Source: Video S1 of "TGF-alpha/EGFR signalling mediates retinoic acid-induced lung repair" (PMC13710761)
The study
The authors ask how retinoic acid (RA), a vitamin A metabolite, acts in lung repair, using mouse lung slices and cultured human lung endothelial and epithelial cells, and whether endothelial cells signal to epithelial cells.

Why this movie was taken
To choose time points for RNA profiling in a Matrigel-based angiogenesis assay. Primary human pulmonary microvascular endothelial cells (HPMECs), serum-starved for 24 h, were seeded on growth factor-reduced Matrigel and treated with 10 μM RA. A companion movie shows the ethanol vehicle control. Single panel, greyscale, no fluorescent marker described. Widefield microscope, 10×/0.30 objective, 37 °C, 5% CO2, one image every 20 min. The printed clock runs from 40 to 200 min; the caption gives a 4 h imaging period. Scale bar 200 µm.

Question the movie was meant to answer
How do the position, shape and arrangement of RA-treated HPMECs on Matrigel change over time, if at all, and when?

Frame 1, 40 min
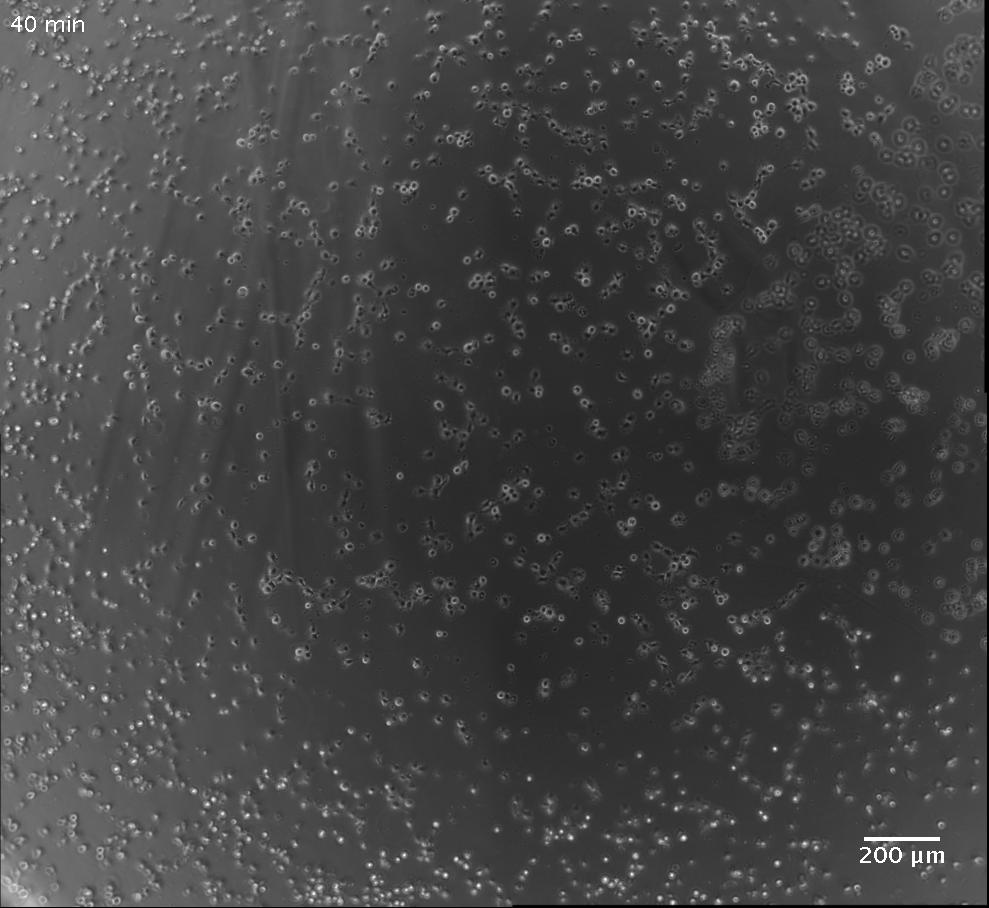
Human lung microvascular endothelial cells have been placed on Matrigel, a soft basement-membrane gel rich in laminin and collagen IV. In other work on this kind of gel, cells grip it through integrins, pull on it with actomyosin and gather into cords joined by cell–cell contacts. Time-lapse of umbilical vein endothelial cells showed cords forming within about 4 h, mainly by cells stretching until they met, with little migration or division [PMC3013101]. Serum starvation and the growth factor-reduced gel lower background stimulation. RA, which acts mainly through nuclear RAR/RXR receptors, could alter the process by changing transcription; the movie should show when rearrangement occurs, but only comparison with the vehicle control can assign an effect to RA.

At 40 min the population is at the attachment stage, with early association. Most cells are still compact and rounded, refracting strongly at their edges, and lie singly or in small groups. Some are slightly elongated, and short chains a few cells long have formed in the middle and lower field, but no closed meshwork exists. Those chains may be early pulling together or simply uneven seeding; one frame cannot tell. The apparently larger, ringed cells at one side are probably out of focus, not spread.

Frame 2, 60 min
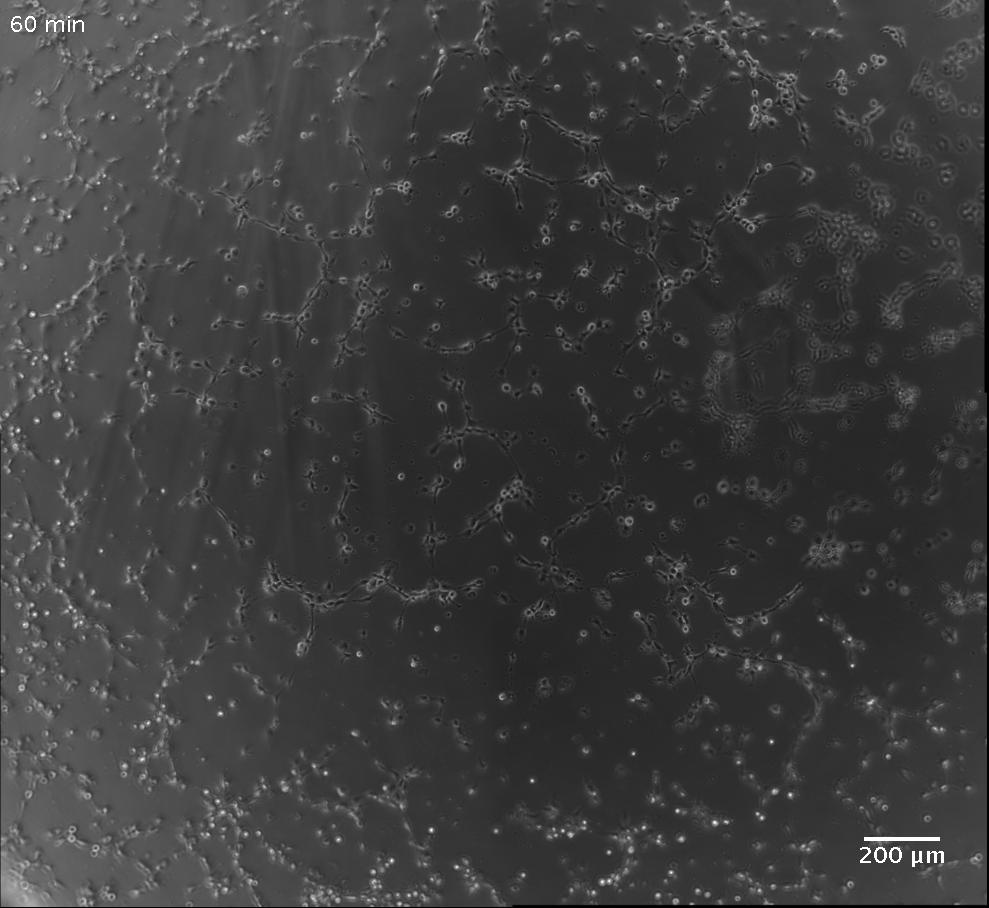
The endothelial cells have switched from attachment to active network assembly within one 20 min interval. Many compact cells have become spindle-shaped or star-shaped and sent out thin processes. Neighbours now meet end to end, so scattered cells and short chains have joined into branched cords a few hundred micrometres long, with bare gel opening between them. Underneath, actin polymerisation is probably driving the protrusions while actomyosin tension draws touching cells together; neither is visible here.

Several cords lie where chains already stood at 40 min, notably the long one in the lower middle field, so those chains acted as starting points, whether they arose from seeding or early pulling. Most cords still end freely, few loops are closed, and many single cells remain round, so assembly is uneven. The speed suggests that cells are mainly using machinery they already have rather than dividing, though an early RA influence cannot be judged without the vehicle movie.

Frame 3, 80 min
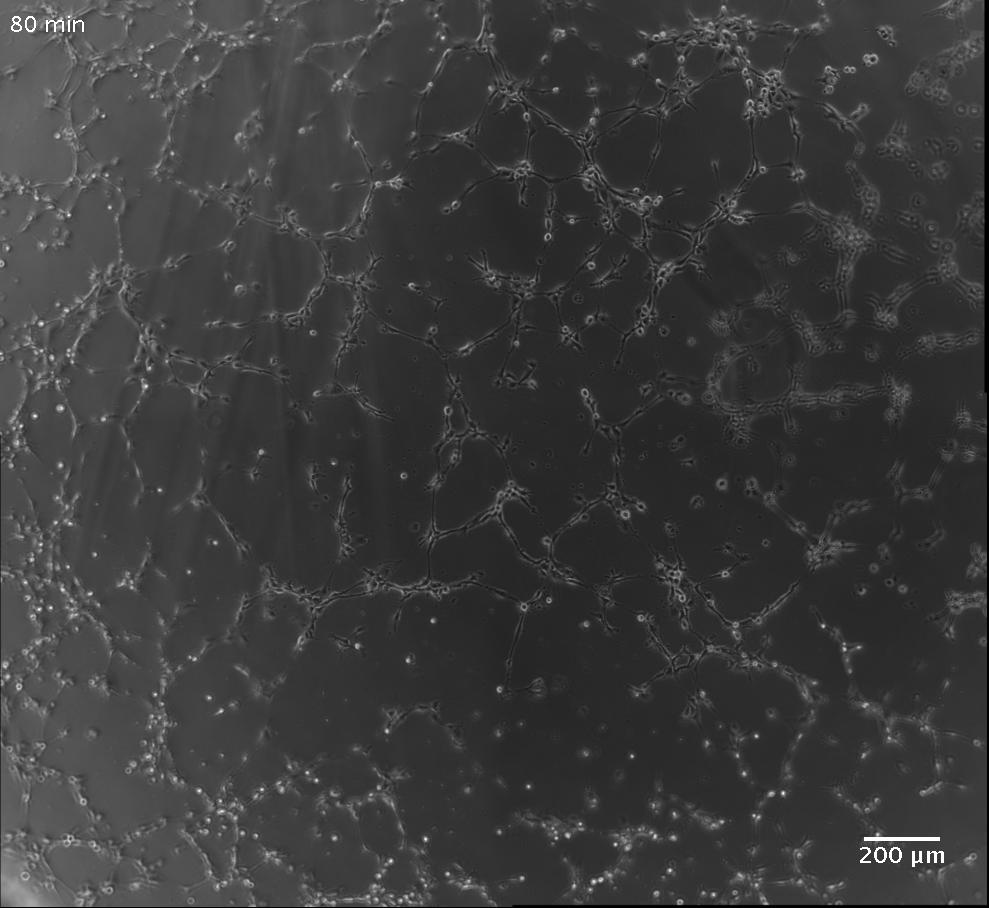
The endothelial cells have moved from building separate cords to linking them, so an open polygonal meshwork now spans much of the upper and middle field. Elongated cells, often in single file, bridge gaps that were open at 60 min. The long lower-middle cord, for example, has gained links to the branch above it and the cell group beside it. Several upper cords now enclose cell-poor gel, and cells gather where branches meet.

Many bridges run nearly straight between these junctions, which suggests that they are under tension. Protruding cells probably followed strain or aligned matrix between cords, then held on through cadherin contacts, but chance encounters could also make such links. Many scattered cells have joined nearby cords, while the main cords have mostly kept their positions, so growth is largely by recruitment and bridging. The sparser lower field still has rounded single cells and free ends, so local cell density probably limits closure there.

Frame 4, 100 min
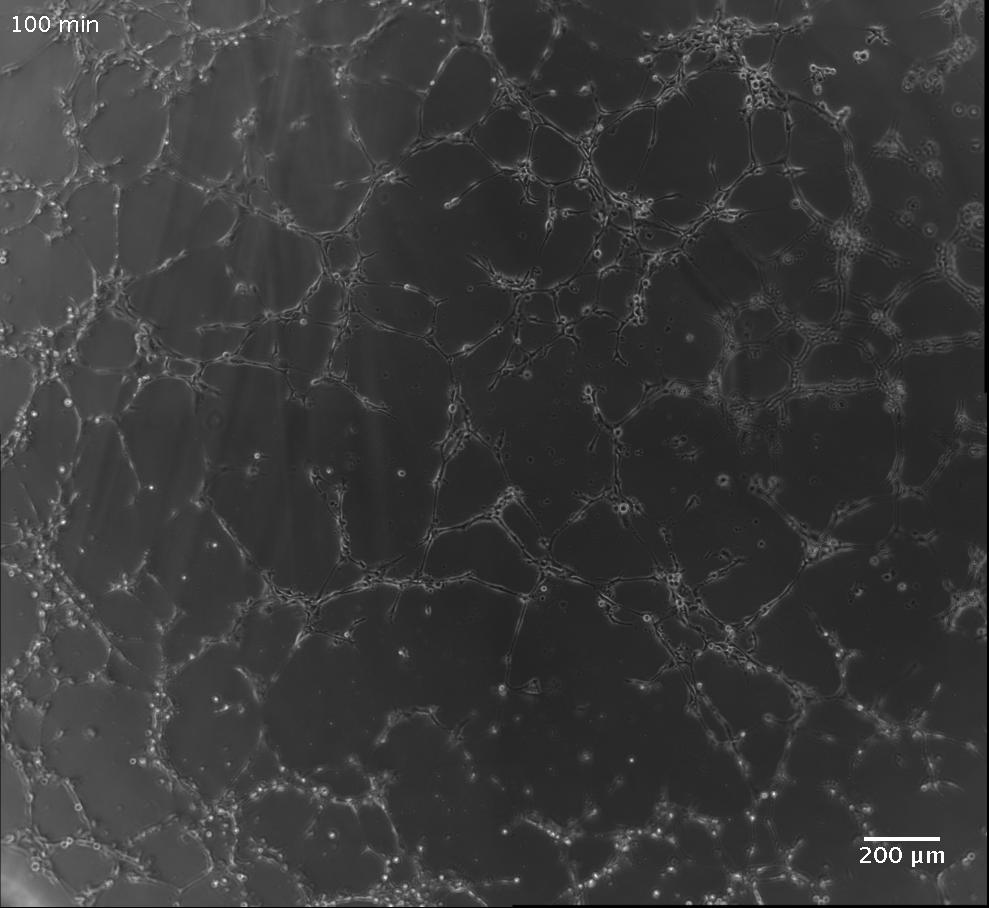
The endothelial cells are now closing and consolidating the mesh, mostly along the framework already present at 80 min, so that most of the cell-covered area now belongs to one connected network. A separate chain above the long lower-middle cord has joined it, and a cord beside that chain now runs into its end. On the right, cells have bridged the gap between the dense upper cluster and the large junction below it, and new struts have closed smaller polygons nearby. That region is slightly out of focus, so its cords look thicker than they are.

Several cords look smoother and more continuous, with fewer round cells along them. Actomyosin tension and tightening cell–cell contacts probably draw neighbours into line, although further spreading alone could contribute. Most large junctions hold their places, suggesting that pulls from opposing cords roughly balance.

An isolated group in the sparse lower middle remains unjoined and several sprouts still end freely, which fits limitation by local cell density. Individual cells change shape less than they did from 40 to 60 min, but linking is as fast as at any time so far: the last small gaps between neighbouring cords are being bridged together.

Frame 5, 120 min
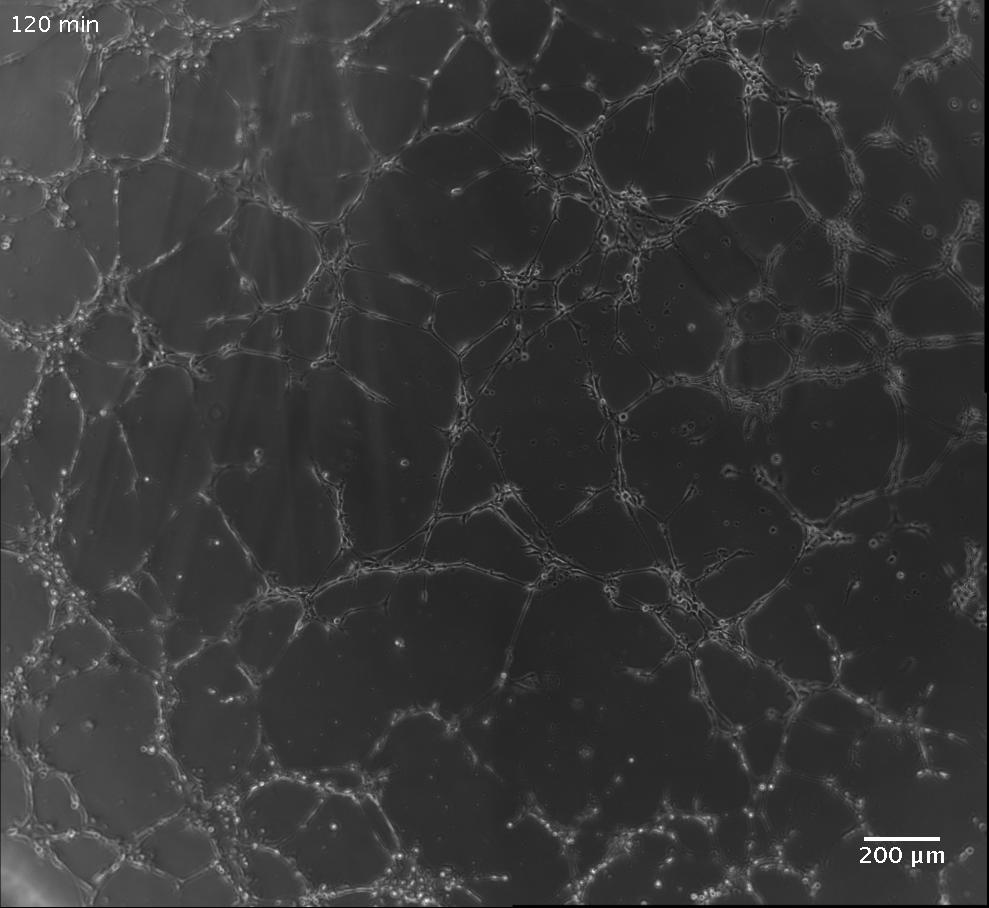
The endothelial network is now gaining closed loops as sprouts reach across gaps and dock on opposite cords. In the centre, a free-ended chain has reached the vertical cord, while a sprout above it has reached the cell group below. Thin, straight processes also bridge the upper junctions, and cells in the upper left have completed a rounded loop. In the lower right, a short bridge that was a single thin strand at 100 min has thickened, and a new fine process now ties the branch below it to a loose chain of cells.

At the same time, cells around the large upper-middle junction have packed together and partly filled its small openings, while nearby cords look leaner. Tension along cords is probably drawing cell bodies into junctions and stretching the cells between them, although active migration along cords could do the same.

The isolated lower-middle group has elongated at both ends. A faint process now runs between it and the sprout descending from the long central cord, and its other end has nearly reached the lower-left junction, so cells are making contact before any cell body fills the gap. Larger junctions mostly stay put, so new links are refining an established framework; the movie alone cannot tell whether RA alters this timing.

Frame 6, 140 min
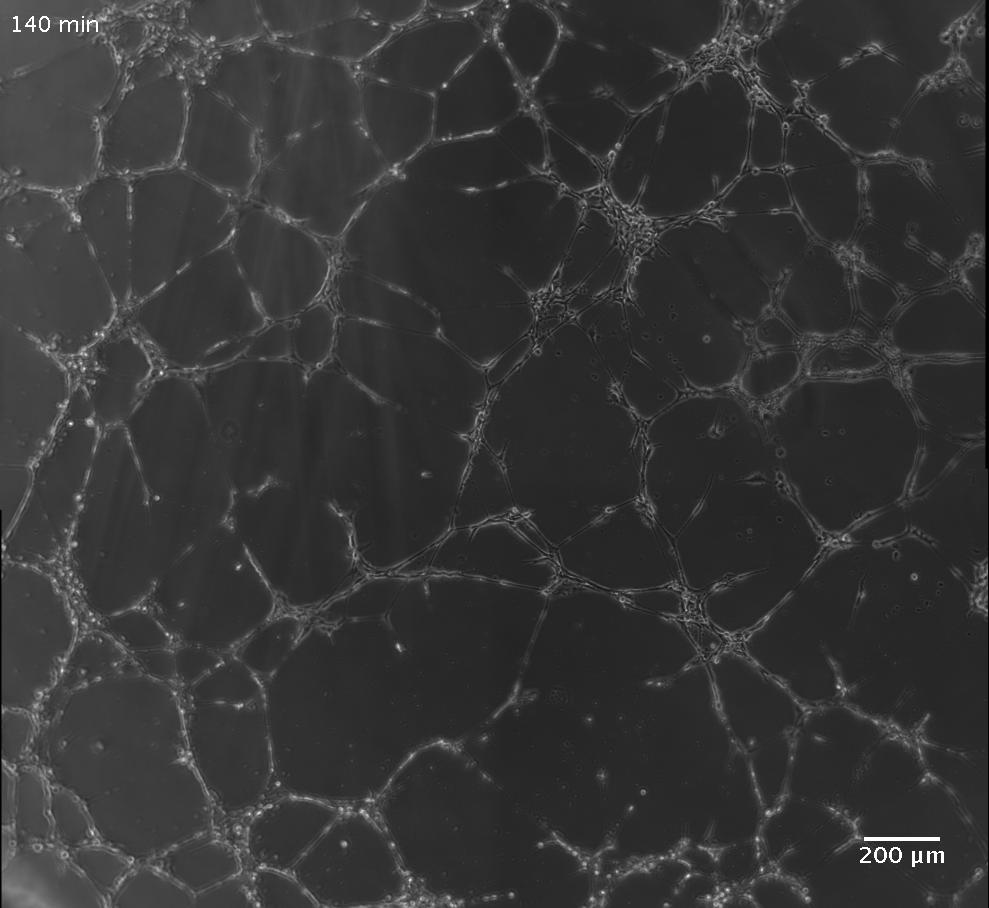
The endothelial network is now closing large gaps, collapsing small ones and losing some weak links, and it changes more in this step than in any earlier one. The isolated lower-middle group has become a bridge: its cells have stretched into a cord from the lower-left junction toward the sprout descending from the long central cord, with only thin processes over the last part, enclosing a large area of bare gel. To the left, scattered cells have aligned into a continuous strut. Low density thus delayed closure there rather than preventing it.

In the centre, cells of a small loop have packed into a compact junction, and the cord leading down from it has been drawn about 50 µm toward it. The large junction above has also become denser. On the right, neighbouring cords have drawn closer, narrowing small polygons, and the branch above the long lower-middle cord now meets it at a narrower angle. Contractility and spreading cadherin contacts probably pull or zip these cords together, shortening the total cord length. The whole field also shifted by roughly 50 µm, so only movements of cords relative to one another count here.

The oblique cord left of centre has separated from cells at its upper end, perhaps because tension exceeded a weak contact or adhesion. Links are therefore now breaking as well as forming, though whether RA affects the balance remains unknown.

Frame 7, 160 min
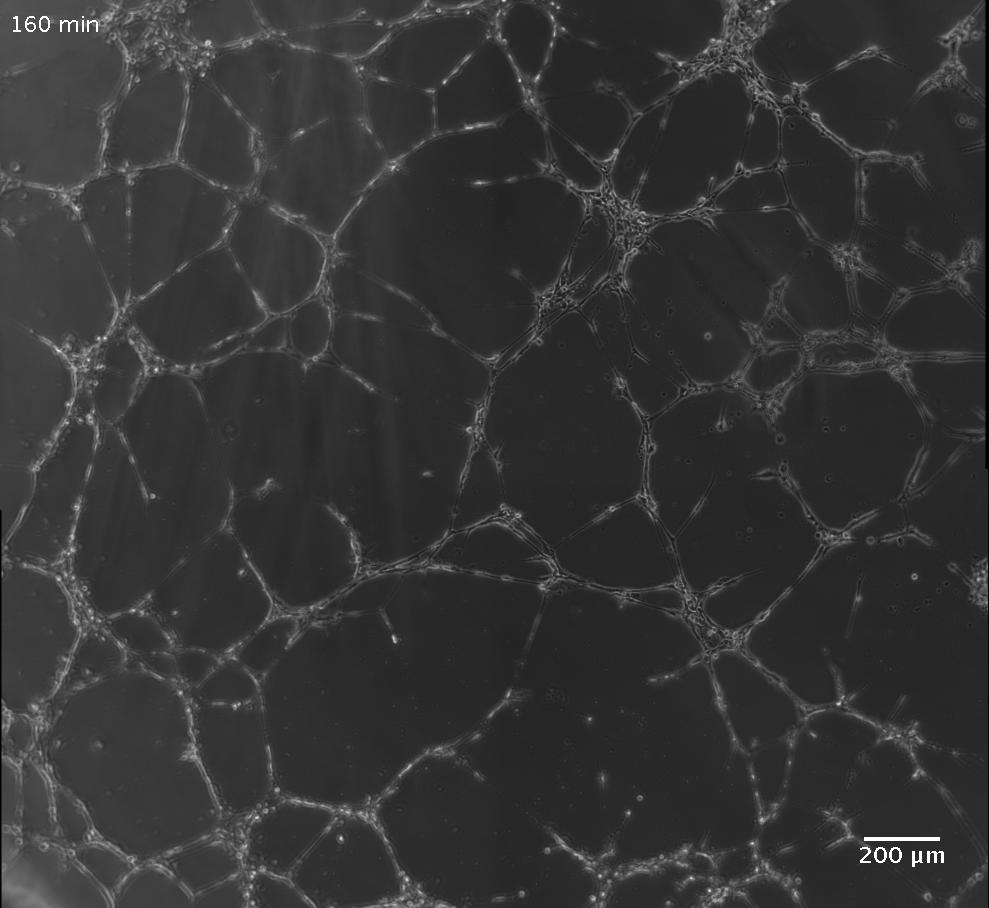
The endothelial network is now mainly tightening, with neighbouring cords fusing and a few links repaired or failing. The branch above the long lower-middle cord has zipped onto it from one end, closing the wedge of bare gel between them and leaving a thicker single cord. Cells in the compact central junction have packed closer, and paired cords on the right have moved together, narrowing the slit between them. Spreading cell–cell contacts under tension would produce this zipping, though neither is visible.

The oblique cord left of centre has extended into the small cell group above it and rejoined it, so a broken link can be remade within 20 min. From that group a fine strand, carrying one elongated cell, now runs straight to the lower-left branch.

Elsewhere, the strand joining the lower-middle cord to the sprout from the long central cord has thinned to a few beads over about 95 µm, as if parting. Near the lower-right corner, cells of a loose chain have drawn into a clump, and a strand below the upper-right cluster has retracted, leaving a faint thread. Actomyosin pull probably strengthens well-supported cords while thin links slip or retract, though cells migrating away could also open these gaps. Most large polygons persist, and the pace has slowed clearly since the previous interval.

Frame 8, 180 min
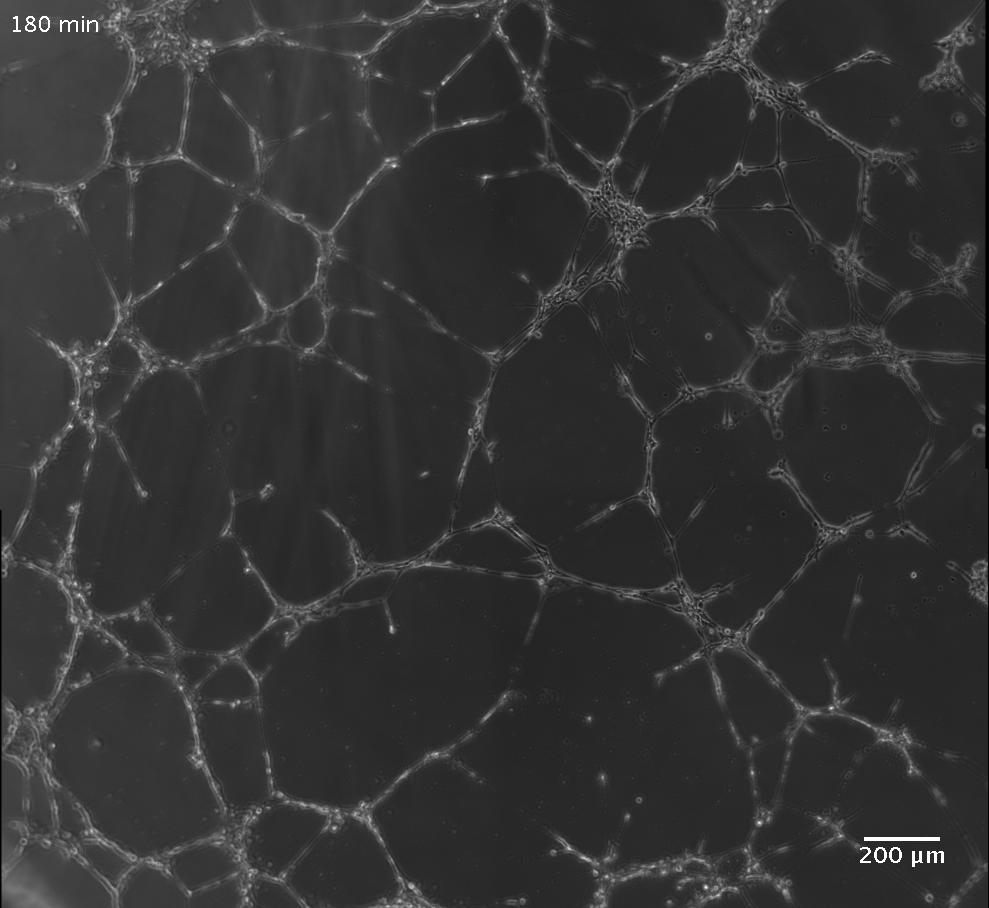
The endothelial network is now mostly losing thin bridges while its thick cords tighten. The strand that tied the lower-middle cord to the sprout from the long central cord has parted: the beads left at 160 min have faded and the gap has widened from about 95 to 125 µm. Both stumps still point at each other, so the large loop closed at 140 min has reopened, at least visibly. A bridge above and to its right has also pulled back from the central cord toward its upper junction.

Below the large upper-middle junction, the thin processes that have long tied its descending cords to the cells beneath are still there but drawn out to threads. On the left, the small sprout group is again linked to the clump beside it by a fine process, and its straight strand to the lower-left branch holds.

Cells in the large junctions have packed tighter, and the former central loop now reads as a thick part of the cord running up to the large junction. Contractility there probably stretches bridges containing few cells until contacts or adhesions slip, although cells may also have migrated out of them. Thick cords largely hold their positions, so the main architecture is stable while its weaker edges remain dynamic.

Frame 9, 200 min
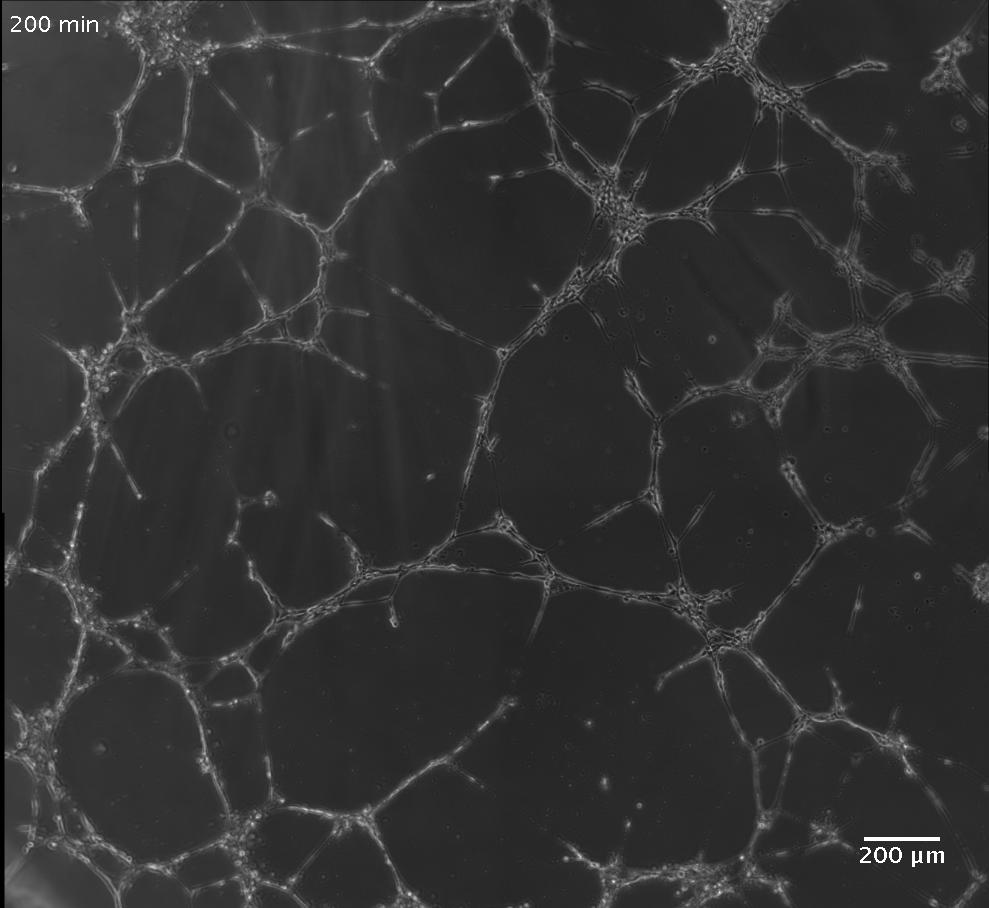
The endothelial network is now losing thin bridges faster than it gains them, while its thick cords and large junctions persist. Left of centre, the oblique cord has parted again from the small sprout group, so the link remade at 160 min did not last. The fine strand from that group has also failed, leaving a short process on the lower-left branch. In the upper left, a thin strut between two junctions has opened a gap, and below the large upper-middle junction a descending thread has parted from the cord beneath it. The strand parted at 180 min remains open.

A few fine threads still span gaps in the upper field, but they were there earlier, so no clear new bridge has formed. The paired cords on the right have packed closer. Contractility probably draws cells into cords and junctions, overstretching sparse bridges; weakening adhesion or migration could contribute.

Overall, cells changed shape fastest from 40 to 60 min, most linking into one network occurred from 60 to 100 min, loops were most numerous at 120–140 min, and compaction and bridge loss then dominated. Whether RA alters that timing requires the vehicle movie.

